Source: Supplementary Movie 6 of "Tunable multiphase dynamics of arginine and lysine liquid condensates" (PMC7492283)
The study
The authors make liquid droplets in vitro, without cells, by mixing positively charged homopolymers, poly-L-lysine (polyK) or poly-L-arginine (polyR), with negatively charged uridine nucleotides or poly-uridine RNA. They compare the material properties of the droplets and test what happens when both polymers are present.

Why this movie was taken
It is one of a series in which polyR is added to pre-formed polyK droplets at different UTP concentrations; this is the 1.5 mM UTP case, charge-matched to the polyK. PolyK (15-30 kDa, 6 mM monomer, 10% FITC-labelled) is green. Droplets settled for 2 h before an equal amount of polyR of 50 residues (about 1% Dylight594-labelled, false-coloured magenta) was added. Single merged view, spinning disk confocal, about 1 s per frame; the printed clock runs from 0 to 153 s. Zero is the first frame in which polyR emission was detected. No scale bar in the frames shown.

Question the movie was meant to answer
What happens to existing polyK-UTP droplets, and where do the two labelled polymers go over time, after polyR is added?

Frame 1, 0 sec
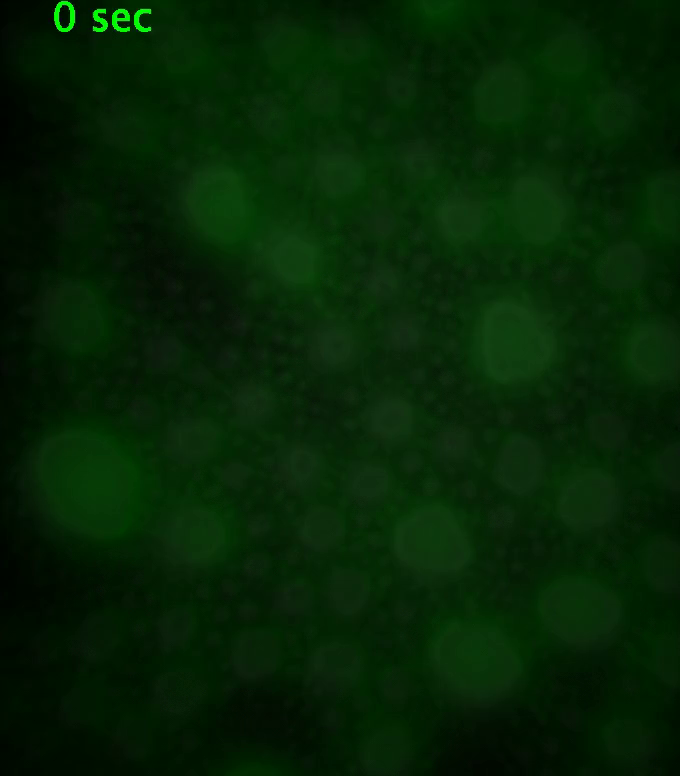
This is a cell-free model of a condensate. PolyK, with one positive charge per lysine, and UTP, with up to four negative charges, attract each other and release their counterions. They separate into a polymer-rich liquid in equilibrium with a dilute solution. At 1.5 mM UTP the nucleotide charge roughly matches 6 mM lysine, so little UTP should be spare. Adding an equal amount of polyR makes the two polycations compete for that limited UTP. In other work, RNA coacervates of lysine-rich peptides are more dynamic than those of arginine-rich ones (PMC6606616). That is expected if arginine's guanidinium grips phosphate more tightly than lysine's amine and also stacks on the base. PolyR might therefore mix into the droplets, form a separate phase or displace polyK; the two labels can tell these apart.

At this moment the polyK droplets are still intact. FITC-polyK fills many rounded bodies, from large settled droplets to a crowd of tiny ones between them, and the signal around them is polyK in dilute solution plus out-of-focus light. PolyR has only just been detected, and its signal is too weak in this dim, unsharp frame to assign to any place. The faint tint on the droplets follows polyK itself, with no rim on the largest droplet, so the route by which polyR will enter is still open.

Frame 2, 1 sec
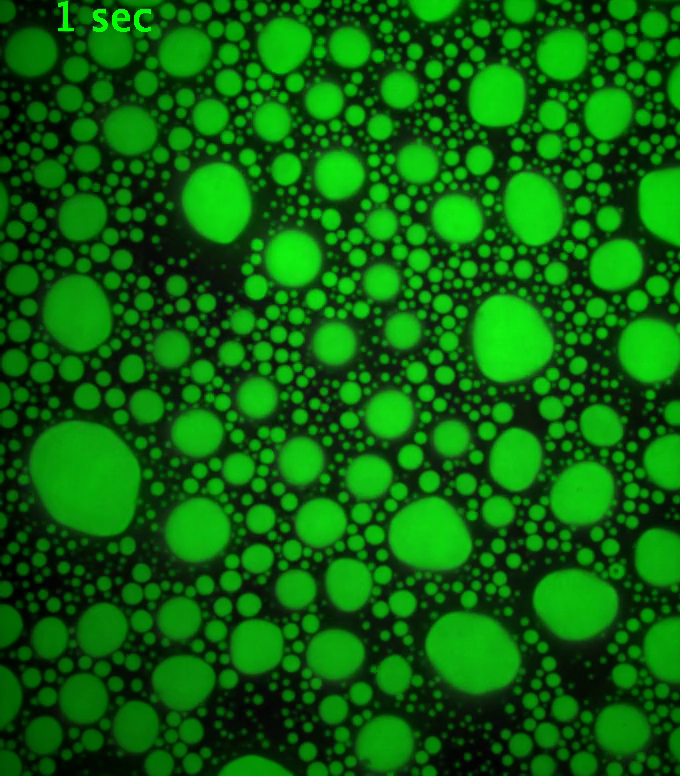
The system is still essentially in its starting state: polyK-UTP droplets with no polyR visible in them yet. The same droplets sit in the same places, and the jump in brightness and sharpness since 0 s is too sudden and uniform to be polyK uptake, so it is an imaging or video effect.

FITC-polyK fills each droplet evenly, with no core or shell, while the solution between them is nearly dark. PolyK is therefore strongly concentrated in one dense phase, as expected near charge balance. Small droplets are round, as surface tension would make them. The largest have smooth but irregular outlines, probably because they merged and spread while settling, with edges pinned on the glass. PolyR detected at zero must still be too dilute here to show in this merged view.

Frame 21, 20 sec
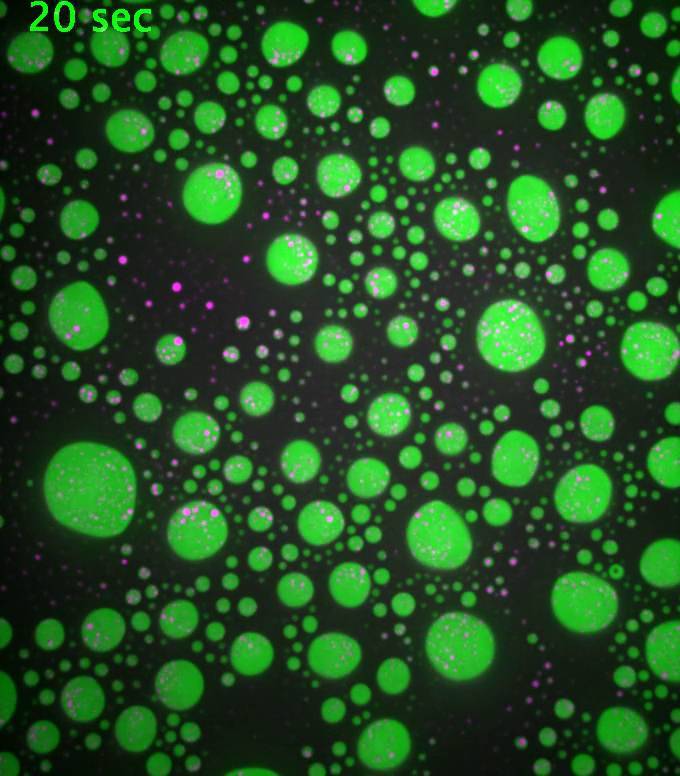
PolyR is taking UTP from polyK and building a second liquid phase inside the existing droplets. It seems to enter through the surface: at 2 s a weak polyR signal rims the largest droplet and then spreads inward over about 3 s. By about 5 s polyR gathers into fine puncta in many mid-sized polyK droplets, often grouped on one side, and the largest droplets follow a few seconds later. The puncta become fewer, larger foci in several droplets by 10 s, as expected if small liquid inclusions fuse. The two polycations are therefore demixing, probably because polyR-UTP is the more strongly bound, denser phase.

The polyK phase is shrinking at the same time. Large droplets lose area and become rounder, suggesting their edges have come unpinned, and many of the smallest vanish, as their high surface-to-volume ratio predicts. In the sparse area at upper left, some small polyK droplets have been replaced in place by smaller, nearly pure polyR droplets. With UTP scarce, polyK that loses its counterion probably dissolves; the slightly brighter surrounding solution is consistent with this, though polyR contributes too. Loss is uneven, probably reflecting how polyR spreads from where it was added.

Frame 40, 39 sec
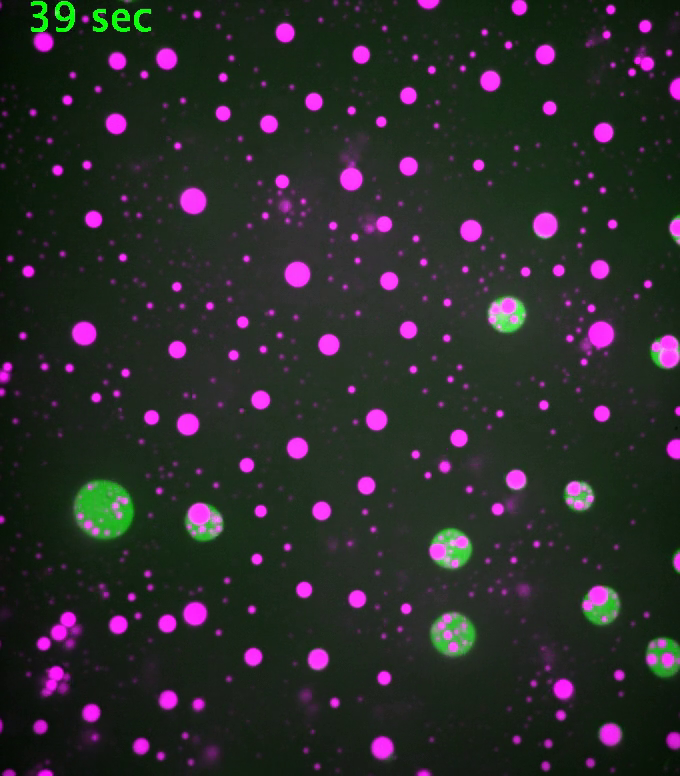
PolyR has now displaced polyK from most droplets, leaving polyR droplets where polyK droplets stood. Within each one, polyR inclusions grow and become fewer, sometimes caught touching, while the polyK around them shrinks to a thin shell and disappears, usually leaving a single round polyR droplet. The smallest lose polyK first, and most mid-sized ones follow between about 26 and 36 s. Only about ten large droplets still hold polyK, and even the largest has lost roughly a third of its diameter.

PolyR is probably drawing UTP out of the polyK phase until polyK has too little counterion to stay condensed. The remaining polyK is still bright, so it is dissolving rather than bleaching, and the faint FITC haze outside fits its release. PolyK surrounding polyR suggests that polyR-UTP has the higher surface tension against water. Some polyR droplets also come into focus where no polyK droplet stood, probably settling from above.

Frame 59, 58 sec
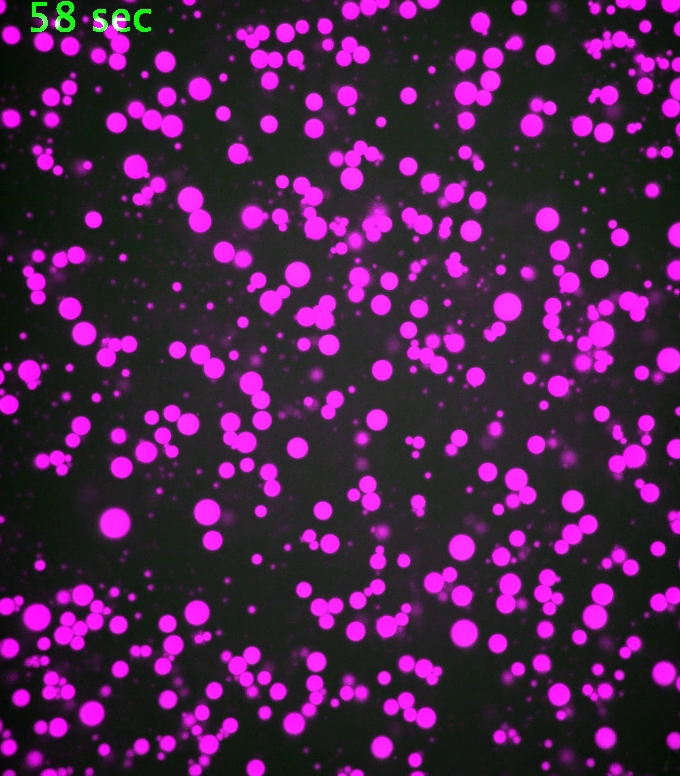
PolyR finishes displacing polyK: the last polyK phase dissolves by 48 s, so no visible droplet remains a polyK-UTP condensate. Size sets the order, with several large droplets still mixed at 42 s but only the largest at 45 s. Inside each, touching polyR inclusions merge into one round droplet within a few seconds, so polyR-UTP is liquid. The largest ends as a polyR droplet about half the diameter its polyK parent had at 39 s, so most of the polyK has left. FITC outside does not brighten, probably because released polyK spreads into the large volume above, with some bleaching.

From about 42 s, many more polyR droplets arrive, blurred at first and then sharp. They are probably condensates formed in the solution above and settling onto the glass. A few fuse on contact: near the lower left, a newcomer joins a settled droplet as a two-lobed body at 42 s and has rounded into one by 43 s. Many others touch without fusing, and several pairs stay separate for 10 s or more. Perhaps excess polycation charges their surfaces and resists fusion, or they are held on the glass or sit at different heights.

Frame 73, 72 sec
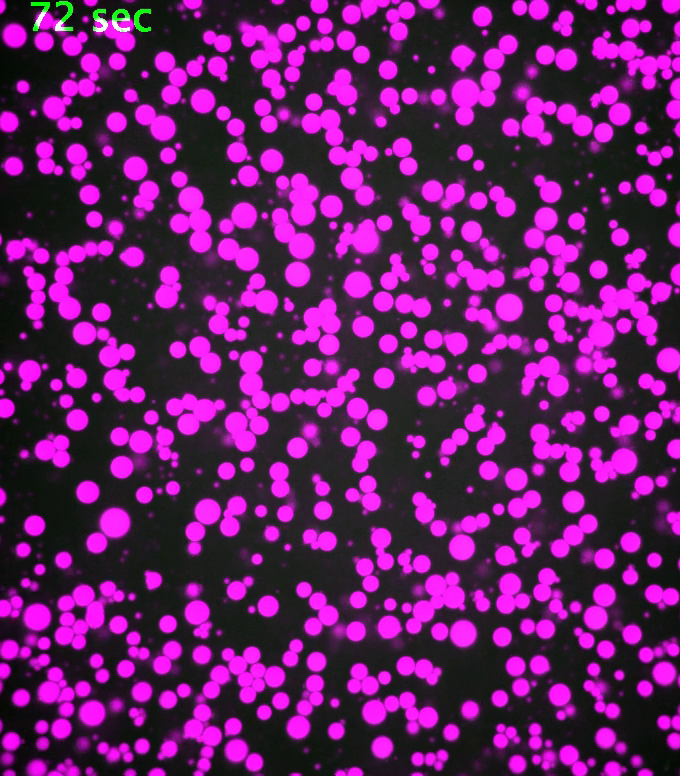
PolyR-UTP droplets keep raining onto the glass, and this settling, rather than exchange with polyK, now drives the change. Newcomers appear as blurs, sharpen within a few seconds and mostly stay put, raising the droplet number by about half. Isolated settled droplets, including the largest, keep their size, so they are not visibly growing from dissolved polyR or by ripening. The arrivals carry no visible polyK shell. They either condensed directly from polyR and UTP above or are suspended polyK droplets that had already converted.

As the surface fills, droplets land against one another and build chains and clusters. Some also fuse: at least fifteen times in these 14 s, touching droplets give way to one larger, round droplet, usually within 1–2 s of the first change. Many other pairs touching at 58 s remain distinct at 72 s, so contact alone does not make them fuse. Inclusions merged within seconds inside polyK and these fusions are as quick, so high viscosity is an unlikely cause; a charged surface or adhesion to the glass probably delays the start. FITC-polyK forms no new droplets, so its displacement persists.

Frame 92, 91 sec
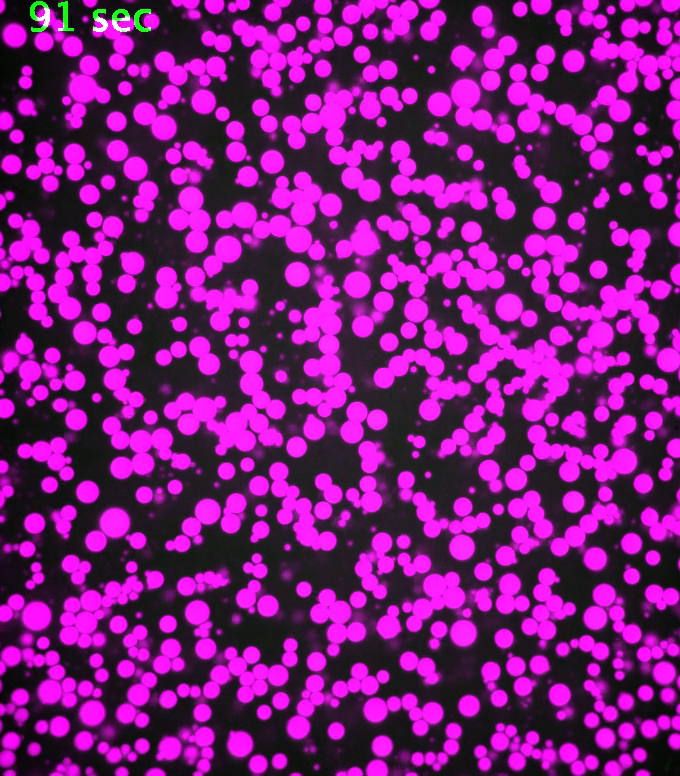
PolyR-UTP droplets are still settling onto the glass, and in the crowded layer more of them fuse. Blurred arrivals keep sharpening into the gaps, and chains thicken into branched clusters. Some outlines overlap, so droplets are probably starting to pile on one another. At least a dozen fusions are clear in these 19 s. In the upper-left region, two touching pairs each round up into one larger droplet within about 3 s of 72 s. Between 88 and 91 s, a settled droplet leaves its place and a larger one appears beside it, probably by fusion.

PolyR-UTP is therefore still liquid after polyK has gone. Yet most contacts, including neighbouring chains, stay distinct for the whole 19 s. Fusion is fast once it begins, so the slow step is probably starting it: draining the film between charged surfaces or breaking adhesion to the glass. Isolated large droplets keep their size, so ripening remains undetectable, and no polyK phase returns.

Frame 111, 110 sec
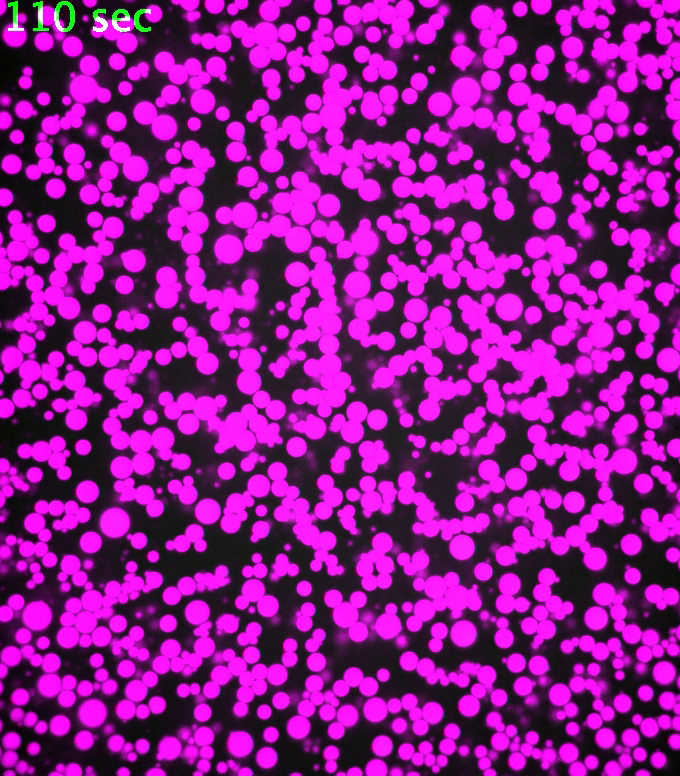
PolyR-UTP droplets keep settling onto the glass, so the layer gets denser without any further exchange with polyK. Blurred arrivals still sharpen into the gaps, filling some and joining separate chains into longer branched networks. Many newcomers are small, as expected if smaller droplets fall more slowly and arrive last, though fresh condensation above could also supply them.

Fusion continues but stays the exception. Below the middle of the left half, a settled droplet joined by neighbours becomes a misshapen body by 104 s and one larger, round droplet by 110 s. A nearby cluster also gives way to a larger droplet, probably by fusion. By contrast, droplets arranged in a small ring by 94 s keep its centre open to 110 s. That fits a barrier to starting fusion rather than a stiffened interior. Within the densest clusters, overlap cannot be told from fusion.

Isolated large droplets still neither grow nor shrink, and no polyK phase reappears.

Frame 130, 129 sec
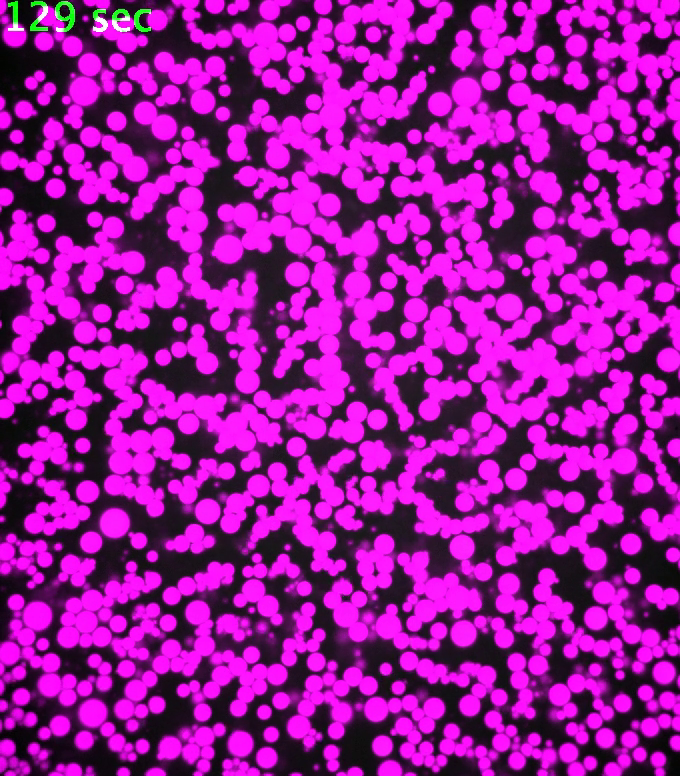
PolyR-UTP droplets are still settling, so the change remains assembly of the polyR phase rather than exchange with polyK. Most newcomers are small and land in gaps or against settled droplets. They turn an open chain beside the big isolated droplet at lower left into a nearly closed ring, and extend short strings of beads elsewhere. Some newcomers seem to descend as clustered blurs, so droplets may already stick together above the glass. If so, glass adhesion alone would not explain their slow fusion, and a charged-surface barrier becomes more likely, though crowding of separate arrivals could look similar.

The rosette of droplets at lower left keeps its individual outlines throughout, although its members have been in contact for the whole 19 s. Fusion therefore remains rare, with overlap hiding events in the thickest clusters. Large isolated droplets keep their size, so ripening is still not visible. Blurs remain, so the supply above is not exhausted, and no polyK phase returns.

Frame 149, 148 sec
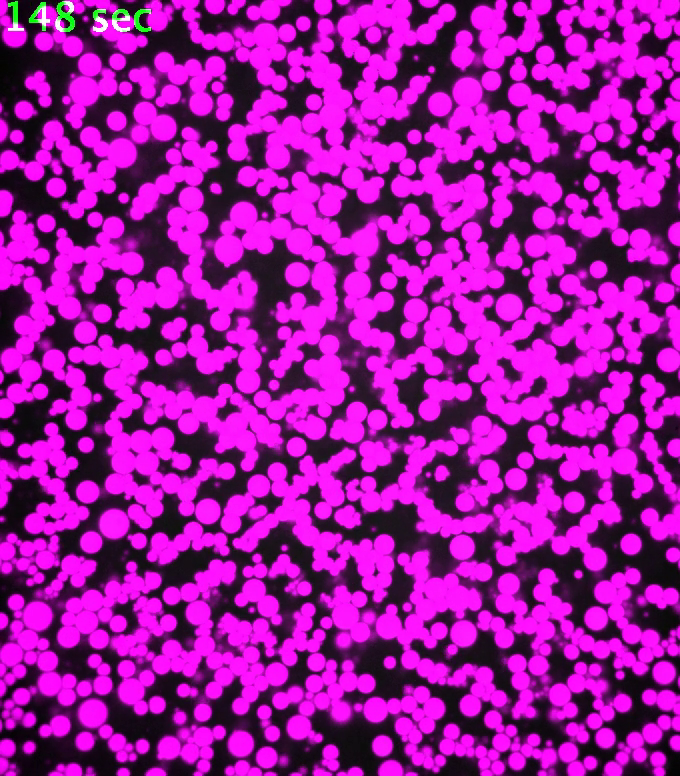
PolyR-UTP droplets are still settling and crowding together, and a few fuse, so polyR-UTP remains liquid about 100 s after the last polyK phase dissolved. Near the lower left, touching droplets give way to one larger, round droplet by about 135 s. In the upper left, a small group is replaced by one bigger droplet, and a neighbouring pair toward the centre becomes one. That is only a handful of clear fusions among hundreds of contacts, so the barrier to starting fusion persists, and crowding alone does not overcome it.

Newcomers are mostly small and increasingly form bumpy clumps of little beads. Some of these sharpen from clustered blurs, which supports, without proving, sticking above the glass. The blurs show that the supply continues.

Isolated large droplets keep their size, so coarsening comes from fusion rather than visible ripening. PolyK forms no new droplets, as expected if polyR holds most of the scarce UTP.

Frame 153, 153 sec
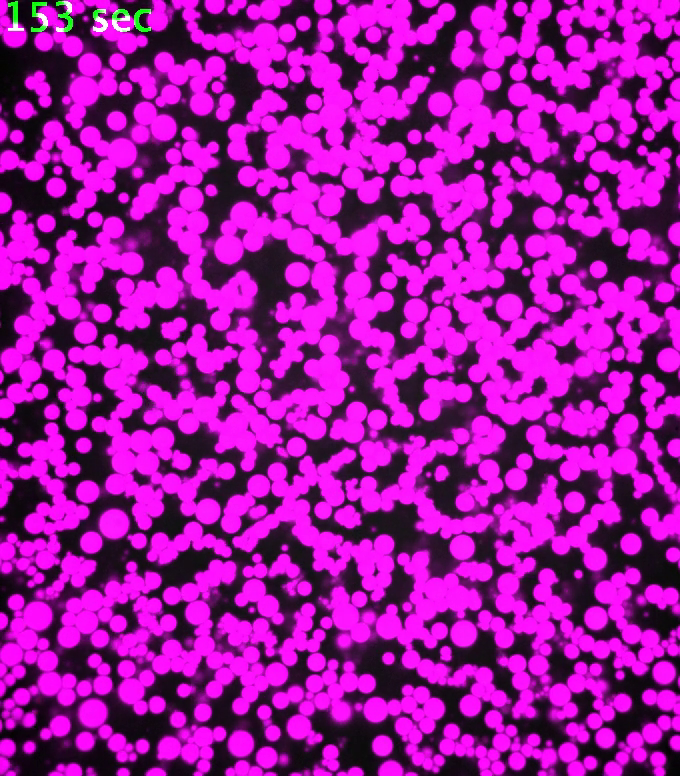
PolyR-UTP droplets change little in these last 5 s, but they still fuse. Most keep their size, place and outlines, so the many touching droplets look kinetically trapped rather than at equilibrium. Yet a few contacts give way: at the left edge two droplets become one round droplet within about 2 s, and in crowded clusters of the upper half touching droplets merge. PolyR-UTP is therefore still liquid at the end. Slow settling continues: blurred droplets remain above the glass, and one clump of beads sharpens as a group, which suggests that droplets can stick before they land.

The recording ends with polyR in the dense phase and no visible polyK droplets. FITC inside the polyR droplets is faint, close to that of the solution around them, so polyK is not concentrated there, although a small retained fraction cannot be excluded. Most is probably dispersed in the dilute solution. The sequence of polyR inclusions, a shrinking polyK shell and then complete loss by about 48 s supports competition for scarce UTP. UTP itself is unlabelled, so its transfer is inferred. In the companion movies at 3 and 4 mM UTP polyK droplets are also lost, only later, so modestly more UTP delays the replacement without preventing it.

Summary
This is a cell-free condensate in which two polycations compete for scarce UTP. At 1 s, FITC-polyK fills the settled droplets evenly and no polyR is visible in them. A weak polyR signal rims the largest droplet at 2 s and spreads inward. By about 5 s polyR forms fine puncta inside many polyK droplets, and by 10 s fewer, larger foci in several of them. The polymers therefore demix rather than blend. PolyR inclusions merge while the polyK around them shrinks and dissolves, the smallest droplets first. At 39 s only about ten large droplets still hold polyK, and by 48 s none does. The usual product is one smaller, round polyR droplet where a polyK droplet stood. PolyR probably binds UTP more tightly, leaving polyK too little counterion to stay condensed.

From about 42 s many more polyR droplets settle from above and crowd into chains and clusters. Dozens of fusions follow, right up to the last seconds, so the phase remains liquid, but most contacts persist. Isolated droplets keep their size, and no polyK phase returns by 153 s.

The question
PolyR replaces polyK in the dense phase. It enters the polyK droplets, probably through their surface, forms a second liquid phase inside them and outlasts the polyK phase, which dissolves by about 48 s. The two phases coexist only briefly. PolyK probably disperses into the dilute solution: FITC outside rises slightly until about 40 s, then fades by spreading or bleaching. The companion 3 mM UTP movie shows this destination better, because FITC in the solution more than doubles as polyK droplets dissolve. PolyK is lost at 3 and 4 mM too, but later. When polyK is instead added to polyR droplets at 1.5 mM, the polyR droplets persist and polyK forms no droplets of its own, so the outcome does not depend on which polymer came first.

This movie answers clearly what happens to the droplets and where polyR goes, but only partly where polyK goes and why. UTP is unlabelled, and a small polyK fraction retained in polyR droplets could go unseen. The key frames are 1 s (polyK alone), 2–39 s (entry, demixing and loss), 48 s (no polyK phase) and 72–153 s (no return).

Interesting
1. Touching polyR inclusions merge within seconds inside polyK, yet most polyR droplets touching in solution stay separate for tens of seconds, although those that do fuse round up in 1–2 s. The delay is therefore in starting fusion. Excess polycation charge may block it, since UTP/polylysine and UTP/oligoarginine droplets are described as positively charged at the surface (PMC12232295), or adhesion to glass may. The contrast is clear, the cause uncertain. Test: vary salt and surface coating, measure zeta potential, and push droplets together with optical tweezers.

2. PolyK surrounds polyR in mixed droplets, best seen at 39 s. PolyR-UTP may have the higher surface tension against water, making polyK the favoured outer layer. The arrangement is certain, and an oligoarginine core in a polylysine shell is also seen in UTP droplets where both phases persist (PMC12232295), but here it is transient and may reflect kinetics. Test: measure interfacial tensions, and find the UTP levels at which both phases last.

3. Small polyK droplets convert first, and the largest still has mostly fine inclusions at 39 s. Supply of polyR, or escape of UTP and polyK, through the surface may set the rate. The trend is fairly sure, though uneven polyR delivery contributes. Test: plot conversion time against diameter under uniform microfluidic delivery, with labelled UTP.

